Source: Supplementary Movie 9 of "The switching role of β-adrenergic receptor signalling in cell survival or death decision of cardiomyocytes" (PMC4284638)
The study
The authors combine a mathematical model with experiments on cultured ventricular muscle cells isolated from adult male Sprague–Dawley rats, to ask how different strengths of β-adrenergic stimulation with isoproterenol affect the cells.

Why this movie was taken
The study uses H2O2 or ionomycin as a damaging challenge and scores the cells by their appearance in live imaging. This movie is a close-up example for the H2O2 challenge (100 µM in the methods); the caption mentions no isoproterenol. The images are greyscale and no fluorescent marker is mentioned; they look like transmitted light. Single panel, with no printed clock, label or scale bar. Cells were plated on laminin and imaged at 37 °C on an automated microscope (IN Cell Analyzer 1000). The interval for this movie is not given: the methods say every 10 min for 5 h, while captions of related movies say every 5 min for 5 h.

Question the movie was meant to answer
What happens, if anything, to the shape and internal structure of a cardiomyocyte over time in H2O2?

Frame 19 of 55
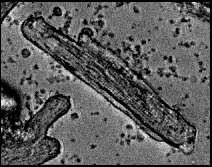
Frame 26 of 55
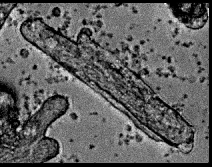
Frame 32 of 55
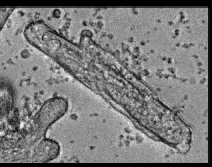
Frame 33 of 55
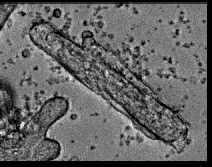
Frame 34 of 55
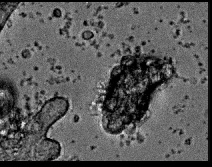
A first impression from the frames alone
Sarcomere striations vanish about ten frames before sustained shortening begins. The frames show cross-striations weakening from about frames 20-21 and gone by about frame 30, while length is unchanged. Shortening is first visible in frames 31-32. Simple rigor or calcium contracture should instead bring the striations closer together as the cell shortens. Inference: swelling mitochondria hide or misalign the sarcomeres, or register is lost under internal tension while laminin holds the ends. If this recurs, texture would be a label-free predictor of collapse that a rod-versus-round score misses.

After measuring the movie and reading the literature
Muscle stripes fade before peroxide-treated heart cell collapses
In the one heart muscle cell that could be tested in hydrogen peroxide, the fine internal stripes lost most of their contrast over about ten frames while the cell kept its length, and only then did it shorten and collapse, an order the authors already describe in words.

What could not be tested comes first. These movies carry no label, so which structure fades, and why, is unknown. Only one peroxide cell is magnified enough to resolve sarcomeres. The idea that fading predicts collapse had to be tested with coarser lengthwise texture, and the result was mixed.

In that one cell (1 of 1) the observation holds. The cross-stripes give a discrete spectral peak with a period of about 2.8 pixels. Their power above neighbouring frequencies is 0.36 at the start, 0.27-0.28 in frames 6-19, 0.21 in frames 20-24, 0.11 in 25-28 and 0.08 in 29-31. So some loss is early, and a faint peak survives at frame 30. The period does not change. Length stays mostly within a pixel to frame 26, then shrinks by 3.5, 6 and 14 pixels at frames 31-33, before collapse at frame 34. Debris stays sharp through frame 31, so microscope focus is not the cause; frames 32-33 are poor images. Lengthwise lines fade on the same schedule and give way to granules, and the interior pales from about frame 12.

The single ionomycin close-up differs. Its body starts shortening while stripes remain measurable; they approach background only when it is about a quarter shorter, and it does not pale. The reversal is not perfectly clean, since stripe power drifts down as it shortens.

Real disorder is favoured, because granules of similar contrast replace the lines, but early paling keeps an optical cause open. The laminin-tension idea is untested.

In wide field, 5 of 11 collapsing peroxide rods lost a quarter of their lengthwise texture 15-47 frames ahead; 6 of 11 gave little or no warning. In the control movie 3 of 10 rods also lost it, one without collapsing. Peroxide and control rods do not differ significantly in texture (p=0.11). All 12 peroxide rods paled, including one that never collapsed, so paling follows exposure and does not predict collapse. Rods were hand-picked from one field per condition.

The nearest known work is the source paper itself. This movie's caption states that sarcomeric structure was disrupted and eventually the cell rounded, and survival scoring required intact sarcomeres. Figure 4g shows a pale, granular, still elongated peroxide rod at 5 h. The supplementary figure pages were not viewed; only their text was searched. Oxidant damage to sarcomeres is known elsewhere.

The observation is sound but ordinary. What remains new is the numbers for one cell and a contrast with one ionomycin cell.

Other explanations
1. Optical fading without sarcomere loss (swelling, leak or index matching): about 30%. For: paling starts around frame 12, before the steep striation loss; all 12 wide-field H2O2 rods paled, by 0.07-0.17, against a median of -0.02 (range -0.07 to +0.105) in 10 controls, p=0.0002, hand-picked rods from one field each, descriptive only. Against: granular texture of similar contrast (std 0.33-0.41 in frames 1-31) replaces the stripes. Labelled alpha-actinin would decide; it is not available.
2. Focus drift: under 5%. Debris is steady through frame 31; local lifting of the cell alone is not excluded.
3. Sarcomeres contracting before the cell shortens: under 5%. Period and length are fixed.
4. Rigor or calcium contracture from the start: unlikely for the fading phase, possible for the collapse at frames 33-34; the ionomycin cell shortens first (1 cell).
5. Ageing in culture: not excluded as a contributor. 3 of 10 control rods lost lengthwise texture: c2 from frame 45 without collapsing, c4 at frame 68, c9 at frame 49 as its shape changed.

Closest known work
Nearest: PMC4284638 (source, opened). Same cell and same order in words. Left as new: numbers only (constant period, near-constant length, a lag of about 6-10 frames in 1 cell) and the measured contrast with 1 ionomycin cell.
PMC6194001 (opened, passages): oxidative modification of SMYD2 leads to loss of myofibril integrity by MMP-2 and calpain 1. Same idea that oxidants destabilise sarcomeres; passages seen use a cardiomyocyte line, fixed neonatal myocytes and isolated myofibrils, with no live order against collapse.
PMC12872633 (opened, passages): adult rat myocytes on laminin, contracture scored from video after ATP depletion; no live striation measure in passages seen.
PMC12325465 and PMC3554719: abstract openings only.
A 2001 videomicroscopy study of apoptosis in adult rat cardiomyocytes is recalled from memory as a lead; a search did not find it.

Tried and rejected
Paling as a predictor of collapse: dropped. It occurred in 12 of 12 H2O2 rods, including the survivor K, so it follows exposure rather than collapse; control c6 also brightened by 0.105, and c9 changed shape without paling.
Texture as a predictor: 5 of 11 for, 6 of 11 against; H2O2 against control not significant (p=0.11).
Peak-to-broadband ratio: too noisy per segment; replaced by power minus null frequencies.
Wide-field striation power: not attempted, period expected at about 1.3 px.
Automatic collapse detection misfired on C and K; collapse frames were read off the plots. Rod K overlaps another cell at the start, so its texture trend is not interpretable.
Ionomycin registration weakens after about frame 35 (correlation under 0.25), and body length at frame 10 (185 px) is an outlier.
My first version said 8 of 10 control rods kept texture; a check gives 7 of 10.

